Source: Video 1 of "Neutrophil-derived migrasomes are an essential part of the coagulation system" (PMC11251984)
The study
The authors study neutrophils in the blood of mice and humans, and ask whether they produce migrasomes in the circulation and what these might do. Migrasomes are vesicles, known from earlier work, that grow on the retraction fibres left behind migrating cells.

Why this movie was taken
It is part of the basic description of neutrophils inside blood vessels. The liver of a living, anaesthetised mouse (methods: male C57BL/6J, 8–12 weeks old) was exposed over a cover glass and imaged on a Dragonfly spinning disk confocal microscope; no infection, wound or depletion is mentioned for this movie. Two labels were injected intravenously: PE–anti-Ly6G (Gr1) antibody (green), which marks neutrophil surface membrane, including any migrasomes derived from it, and AF647–WGA (purple), which marks blood vessels. Single panel, three-dimensional time-lapse, shown as flat images. Stated interval 60 s; the printed clock (h:min:s) runs from 0:00:00 to 1:01:45 over 60 frames. Scale bar 10 µm.

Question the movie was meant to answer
How do neutrophils behave in liver vessels over about an hour, do they form migrasomes there, and where is Ly6G signal found over time?

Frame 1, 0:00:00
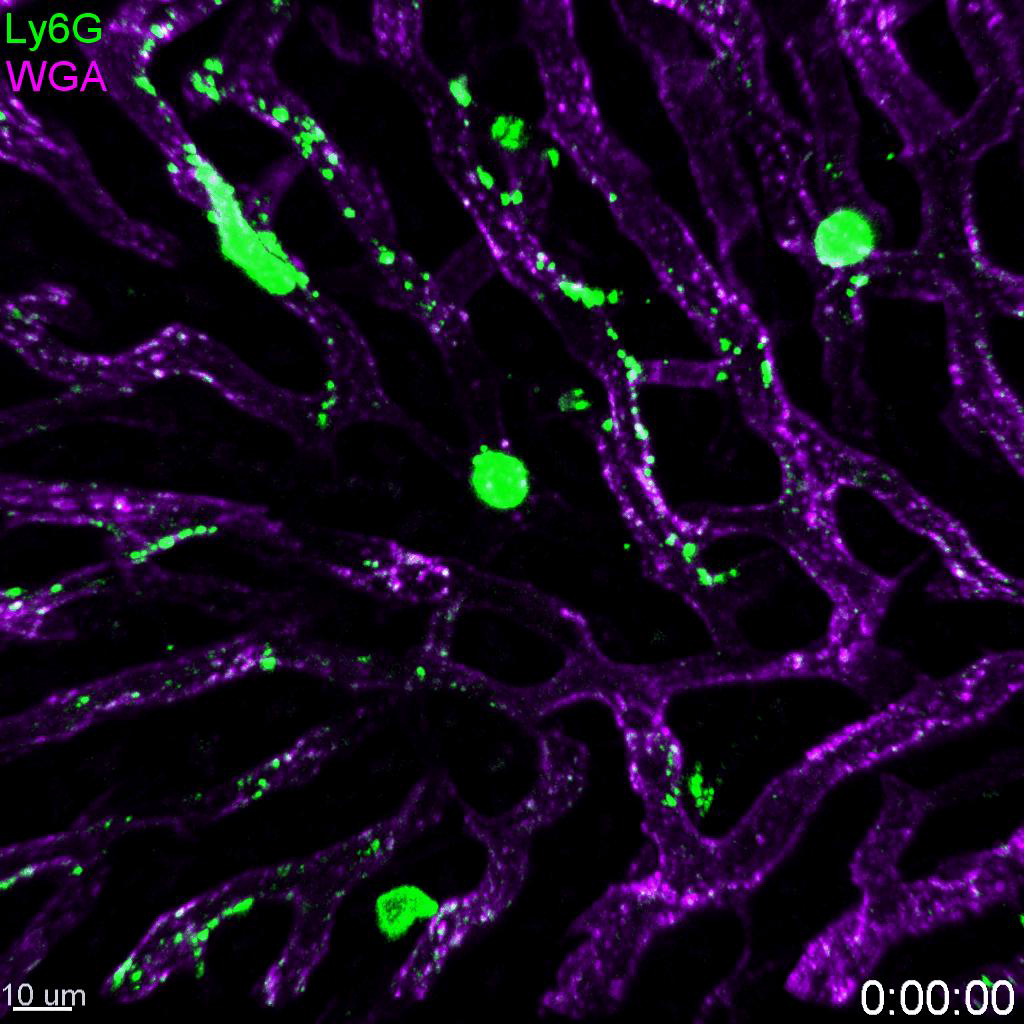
The liver's sinusoids are narrow capillaries that carry blood between plates of unlabelled hepatocytes, the dark areas here. WGA binds sugars on the endothelial surface and outlines this branching network; its bright puncta are probably lectin taken up by endothelial or Kupffer cells. Neutrophils pass through, pause or crawl along these walls, and in channels barely as wide as themselves they stay in close contact with endothelium. A crawling cell can leave retraction fibres on which migrasomes grow, so the movie asks whether neutrophils shed such membrane inside vessels and where it goes.

At the start, few whole neutrophils are present. Three are compact, about 10 µm across, two of them nearly round, as expected of resting or weakly adherent cells. A fourth lies along its sinusoid: a solid body about 15 µm long continues into a narrower, knobbly stretch of Ly6G of similar length that overlaps WGA. That stretch could be its own drawn-out rear or membrane deposited earlier, and one frame cannot show movement.

Much Ly6G signal already lies away from cell bodies, as micrometre-sized particles, some beaded in rows along vessels and others clustered. Their size and alignment fit migrasomes left on earlier tracks, but their origin was not filmed. Cell fragments, or labelled membrane or antibody captured by Kupffer cells, could look similar, particularly in the clusters. WGA overlap does not settle it, because WGA stains migrasomes as well as vessel walls (PMC6389894).

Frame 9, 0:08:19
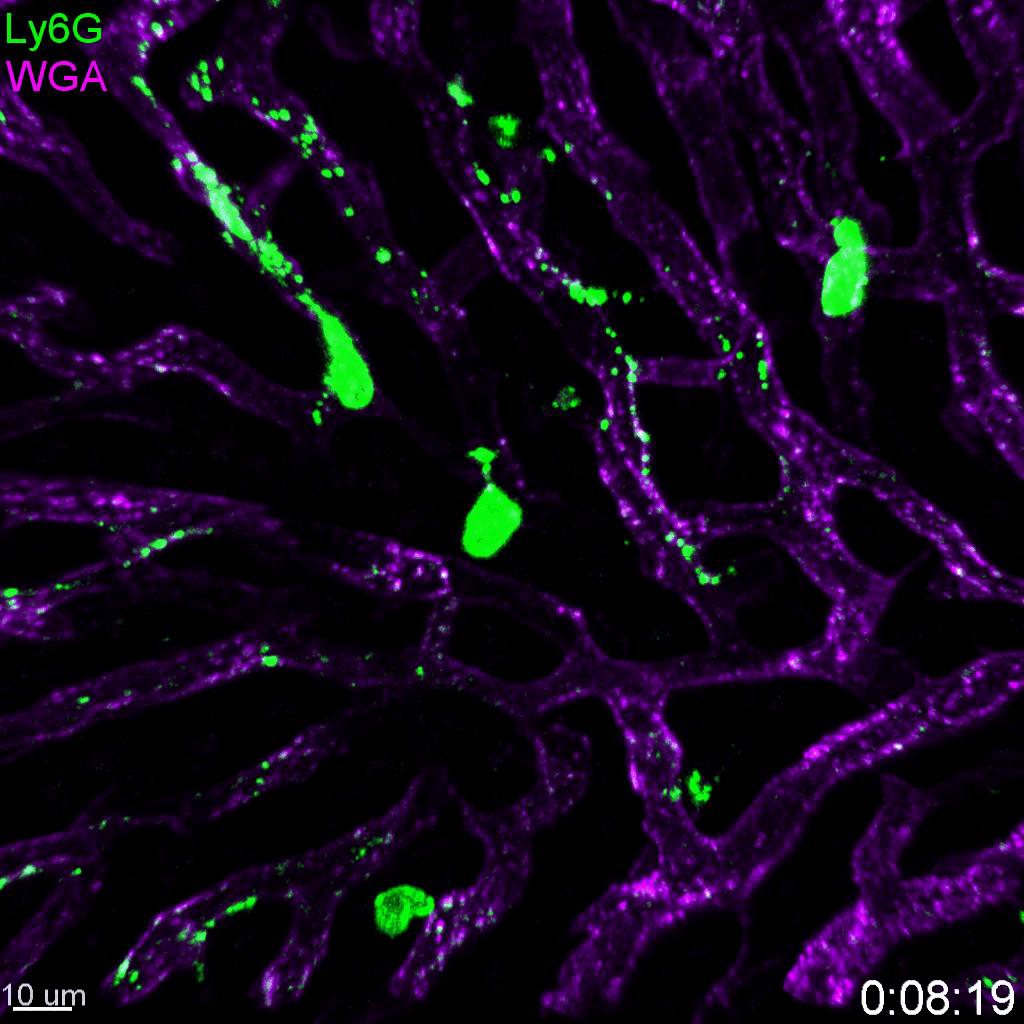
Three neutrophils polarise and move along their sinusoids while their rears stay stuck, so membrane is drawn out behind them. The elongated cell advances about 20 µm, slowly at first, then at roughly 4 µm/min. By about 7 min its body has pulled clear, joined by a narrowing neck to a beaded Ly6G trail. The upper part of that trail has not moved since the start, so it was probably already deposited membrane.

The central round neutrophil waits about 6 min, then shifts some 7 µm within a minute, tethered by a thin strand to a clump at its former rear edge. The neutrophil near the upper right elongates along its channel; the lowest cell stays put.

Actomyosin contraction probably drives the body forward against persistent rear adhesions. This directly shows crawling neutrophils leaving membrane in vessels, and supports a similar origin for older particles. Most of those hold position, so they are attached or captured. Retraction fibres and migrasomes fit, but the coarse clumps could also be torn rear fragments.

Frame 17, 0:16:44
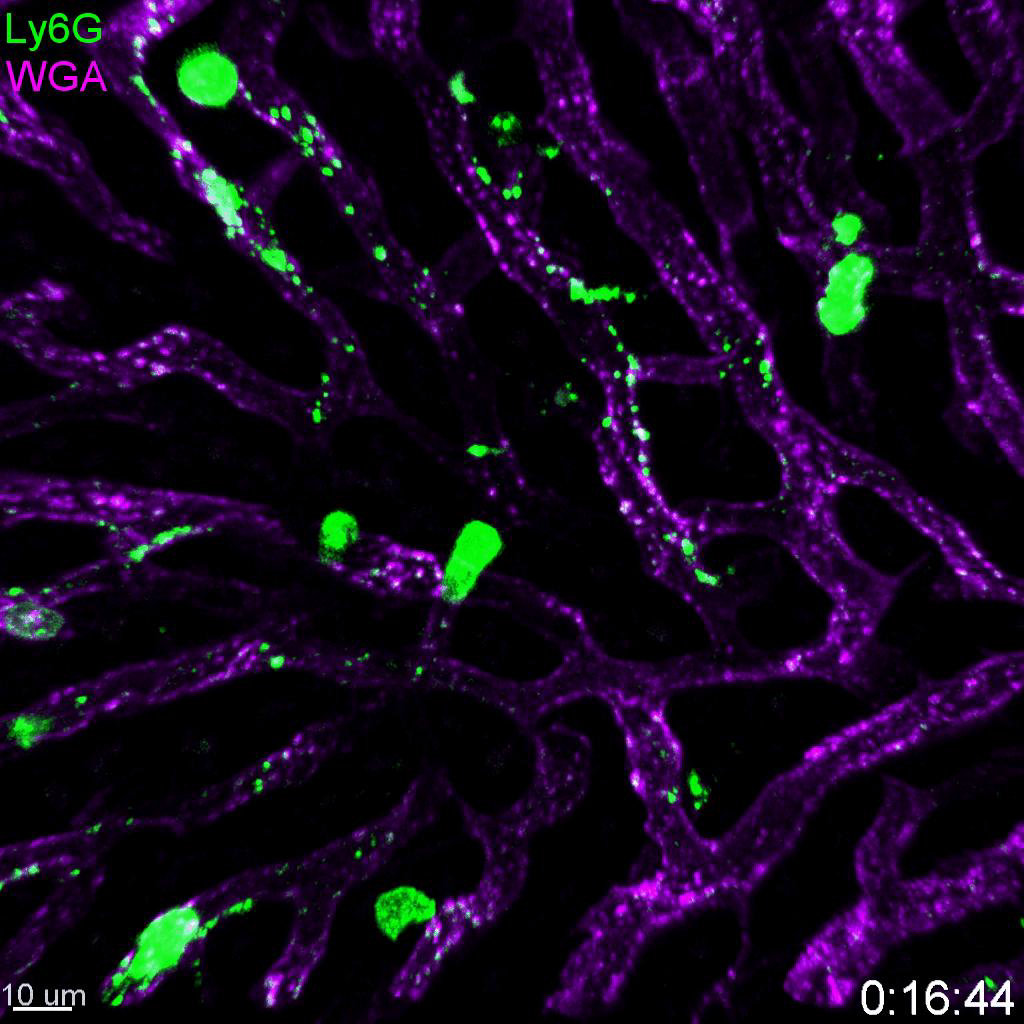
The neutrophils now complete the step they had begun: their stuck rears let go or tear, and the bodies crawl on. The leading cell sheds its tether by 10:25, contracts and travels at roughly 5–7 µm/min, then slows from about 14 min. It leaves its main trail in place, but only one new micrometre-sized Ly6G bead appears on its path near the sinusoid branch point. The row of beads it uncovers there was present from the start, so crawling over particles did not clear them. Its apparent shrinkage by 16 min probably means it is leaving the imaged depth; its path through a region with little WGA does not show that it left the vessel.

The central cell's strand is also gone by 10:25, stranding its clump; the cell then wedges into the mouth of a narrow connecting channel. The upper-right cell's neck thins until a fragment about 5 µm across separates by 16:44. Migrasomes are usually 0.5–3 µm (PMC12916279), so torn rear cytoplasm seems likelier. In mouse liver, Kupffer cells can rip such pieces from the rear of crawling, antibody-coated iNKT cells (PMC5585239), a possibility here because the label is an antibody.

New neutrophils also arrive. A round one appears within a minute on top of an old particle cluster and stays, probably flow-borne then arrested; another enters the lower-left sinusoid and spreads along it.

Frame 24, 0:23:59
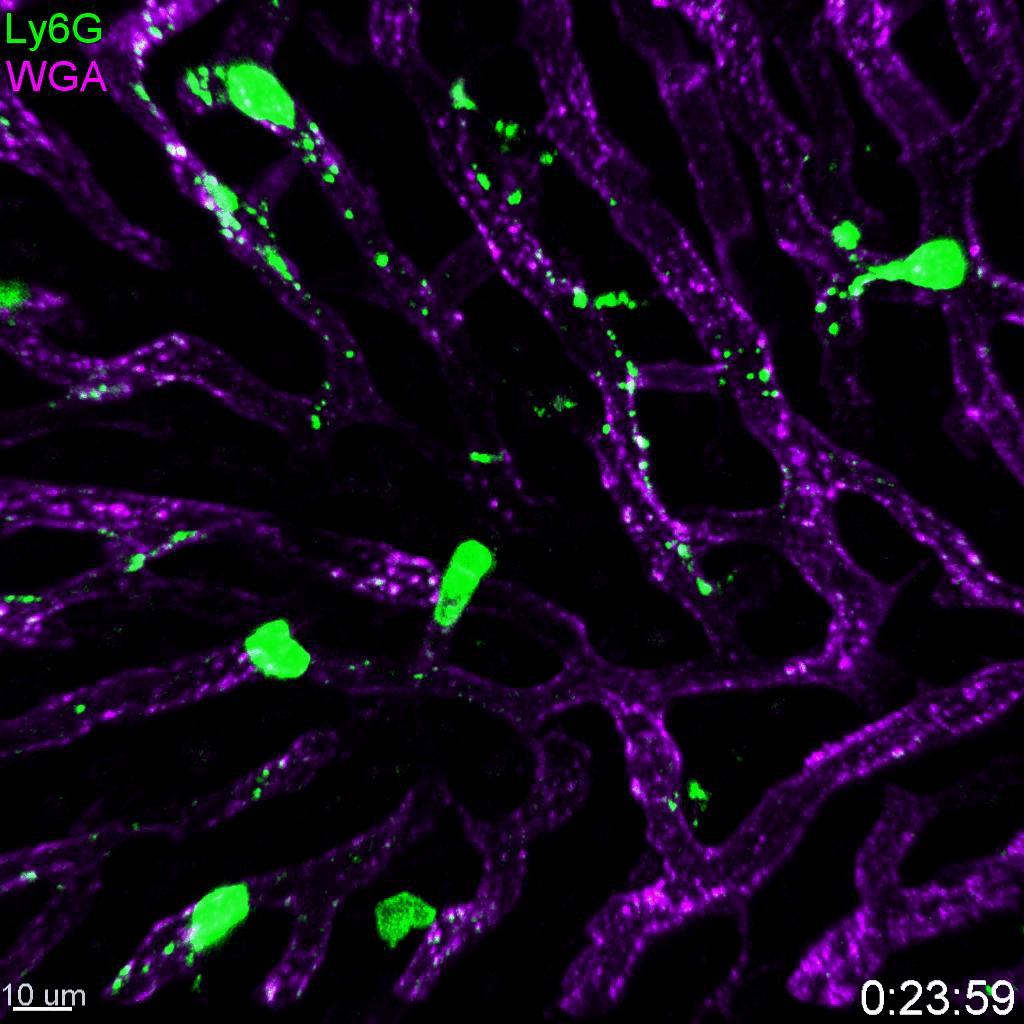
Neutrophils arrest, probe, polarise and crawl in several vessels, and they largely leave the deposits they travel over as they were. The upper-right cell, now free of its torn fragment, pushes a lobe toward a side branch at 17:47, withdraws it, then commits from about 21 min and advances some 13 µm. Its narrowed rear tapers to micrometre-sized Ly6G beads, a likely retraction fibre with migrasomes, while its earlier large fragment stays put and stays large.

The recently arrested upper-left neutrophil elongates from about 20 min and crawls aside. The coarse Ly6G cluster it exposes is the one that lay there before it arrived, in almost the same form, so about ten minutes of contact did not clear it. The lower-left cell retracts its rear and leaves a sparse row of beads, some of which also predate it.

The leading cell regains full size and crawls about 20 µm into a WGA-lined sinusoid. That confirms its shrinkage was a change of depth, and supports its having stayed within the vasculature. There it covers an older particle; whether it merely hides it or takes it up is unclear.

The lowest cell stays arrested, and most older deposits persist, so shed membrane outlasts the cell's passage.

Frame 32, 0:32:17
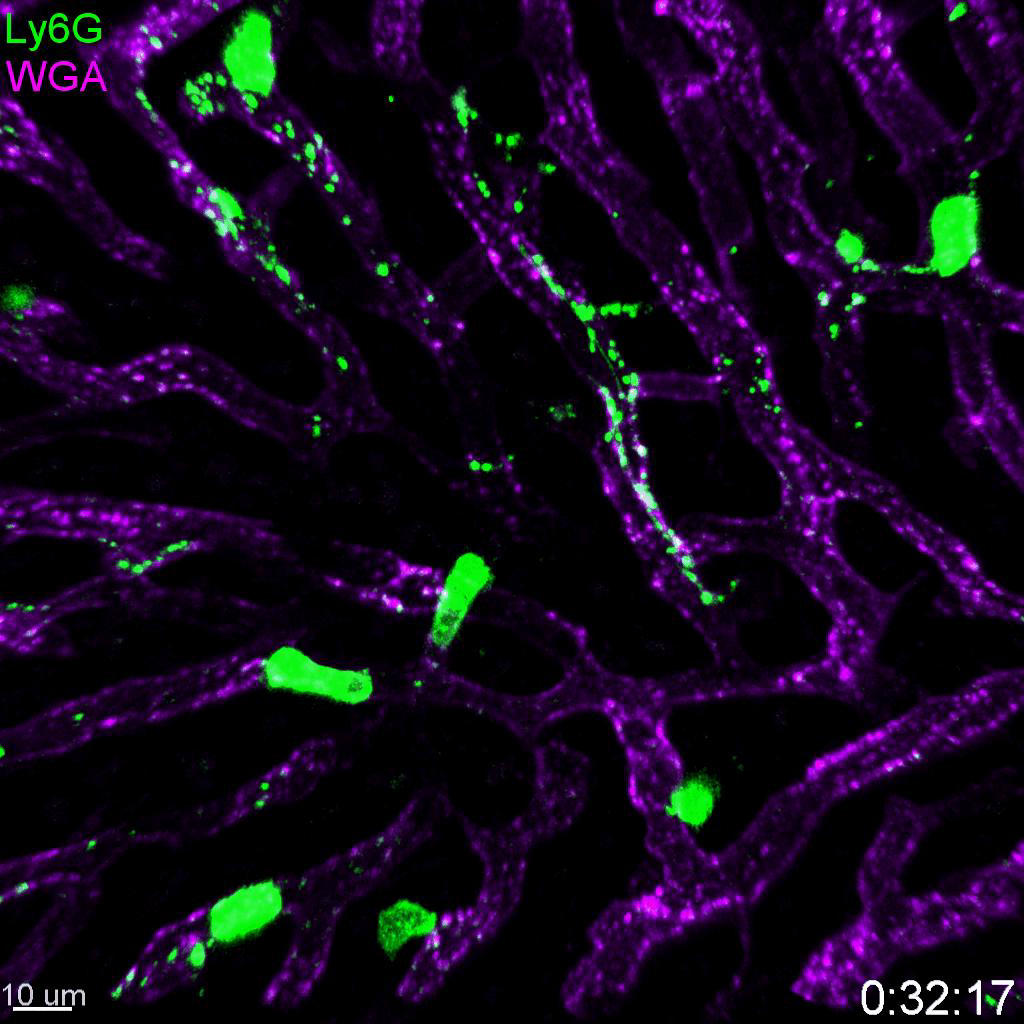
A neutrophil now lays down a membrane trail far faster than the crawling seen so far. It is absent at 27:06, yet at 28:08 it is a round body at the end of the central sinusoid, joined to continuous Ly6G strands reaching back roughly 90 µm. Covering that within about a minute suggests that blood flow dragged a cell stuck at its rear, drawing out thin tethers, though the passage itself fell between frames. By 29:11 the upstream 15–20 µm has recoiled or broken away, as a tether under tension would. The body is gone by 30:13; a round neutrophil arrested about 35 µm downstream at 31:15 may be the same cell. The remaining strands break into micrometre-sized beads, which could be migrasomes growing on retraction fibres or simple pearling of membrane tubes. The older beaded rows could therefore also come from such fast transits.

Another neutrophil comes down the side vessel trailing a beaded strand, abuts the upper-right cell at 27:06, then disappears, leaving the strand. One clump from it moves back up that vessel at about 3 µm/min, against the visitor's direction, so a crawling cell may be carrying it. The upper-right cell turns that way too and its rear thins to a beaded fibre. The neutrophil left of centre repeatedly extends and withdraws a lobe into the vessel ahead, longest at 32:17.

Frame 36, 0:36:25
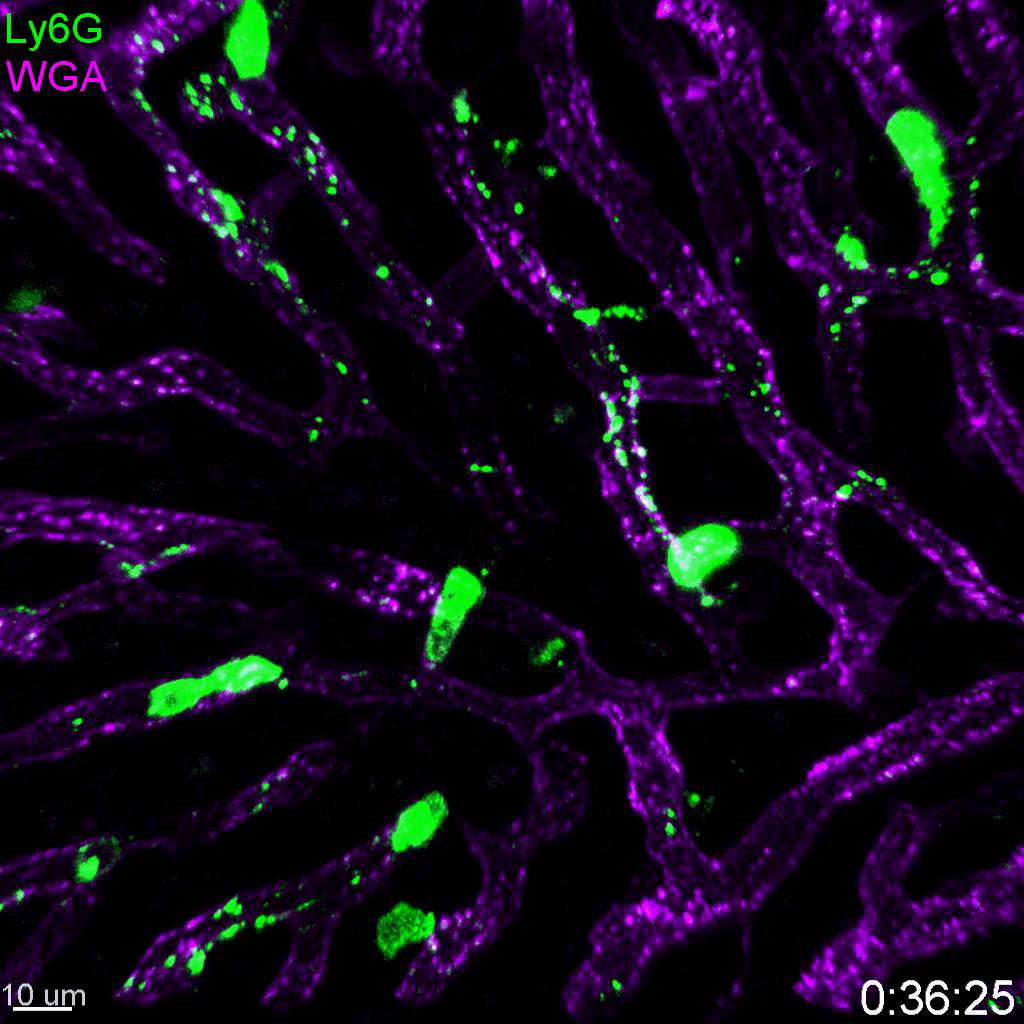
Departing neutrophils leave some new membrane, but they also uncover deposits that were there before them. The neutrophil at the lower left stays put until 34:19, stretches by 35:23 with its rear forked between stuck points, then is found about 30 µm farther on within the next minute. A fine strand, a new Ly6G row and a few beads mark the way it left, so rear adhesions held while the body pulled away; flow may have helped. A second row and a coarse clump lie where deposits already lay before it arrived, so they are at least partly re-exposed.

The cell left of centre reverses and crawls back at about 4 µm/min. The main bead emerging at its rear lies within 2 µm of the particle it covered earlier, so the cell probably hid that particle without removing it. The upper-right cell crawls up its vessel, its tapered tail parting from small beads.

The arrested downstream cell fades and is gone by 35:23, re-exposing older particles over about half their former area. Another neutrophil settles on the fast central trail by 35:23. That trail's upstream part has thinned, so some deposits are lost, while a fresh coarse deposit appears right of it by 36:25 with no depositing cell seen.

From 34:19 a compact Ly6G spot with a faint rim moves along a lower-left sinusoid, possibly a non-neutrophil carrying captured membrane, though a fragment is possible.

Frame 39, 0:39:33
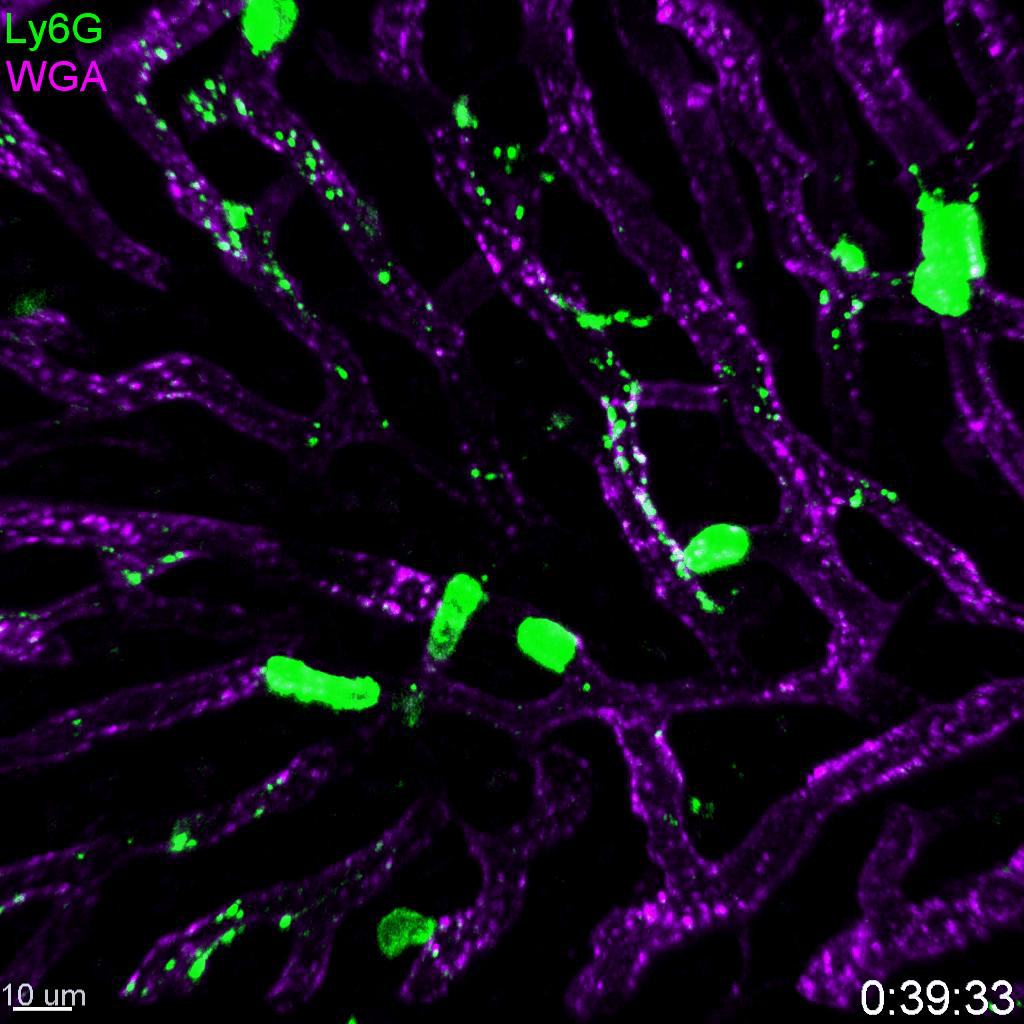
Neutrophils keep sharing the same short stretches of vessel, and the membrane already there outlasts their visits. The cell resting on the fast central trail leaves by 37:29, exposing the beads still in place, so covering them did not clear them. At 39:33 a neutrophil, new or returning, sits almost exactly there. Residual membrane or the narrow junction might favour arrest.

The upper-right neutrophil stops advancing. A second neutrophil appears nearby at 37:29, and the broad, two-lobed mass at 38:30 probably contains both. It then moves about 11 µm back to the branch point, trailing beaded Ly6G strands.

The cell left of centre changes its mind again. It withdraws the lobe it had sent backward within a minute, then extends toward the junction at about 5 µm/min, leaving almost no membrane: crawling does not always shed visibly. Another neutrophil settles ahead of it beside that junction. The lower-left cell fades at 37:29 and disappears, probably in depth, leaving its deposits.

The rimmed Ly6G spot travels steadily at roughly 5 µm/min, crawling speed, strengthening the idea that a cell carries it.

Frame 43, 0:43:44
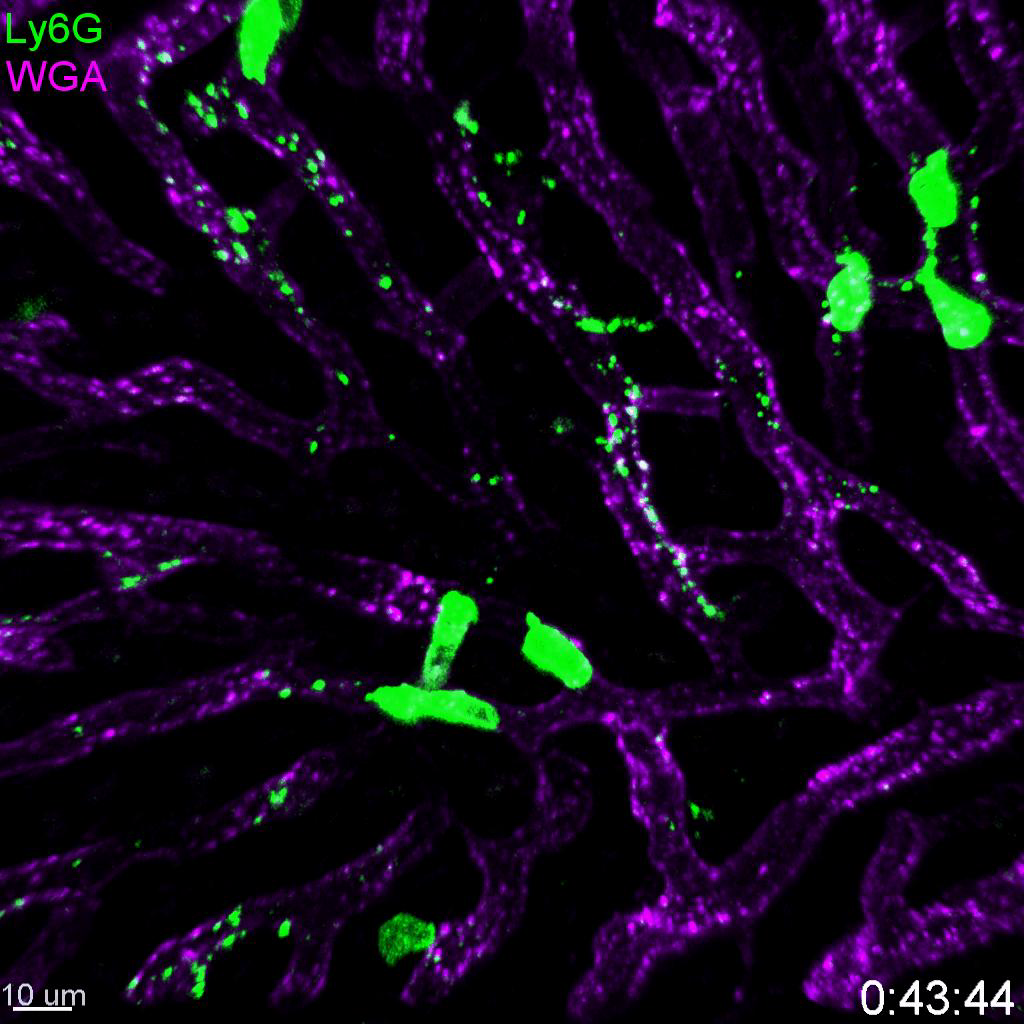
At the upper-right branch point, two neutrophils pull apart while still joined by membrane. The broad mass resolves into two cell-sized bodies by 41:40, supporting my reading that it held both. By 43:44 the waist between them has drawn into a beaded Ly6G strand roughly 10 µm long, probably a retraction fibre or tether with swellings that could become migrasomes; which cell owns it is unclear.

A third neutrophil appears beside them between frames, on the large old fragment, then shifts over neighbouring particles. Flow-borne arrest is likely, but contact does not show uptake.

The elongated cell left of centre surges about 13 µm in one minute, its rear stretched to a thin tail. It then nearly stalls and retracts the tail. One new micrometre-sized Ly6G bead stays where the tail tip was, beside the older particle the cell had covered for about 20 min, which is exposed again still in place. So one crawl both adds membrane and passes over older membrane without clearing it.

The visitor to the fast central trail is gone by 40:37, its beads again undisturbed. Right of that trail, however, a coarse deposit gives way to fewer, smaller beads by 42:42, through fragmentation, detachment or uptake. The travelling Ly6G spot continues at about 4 µm/min.

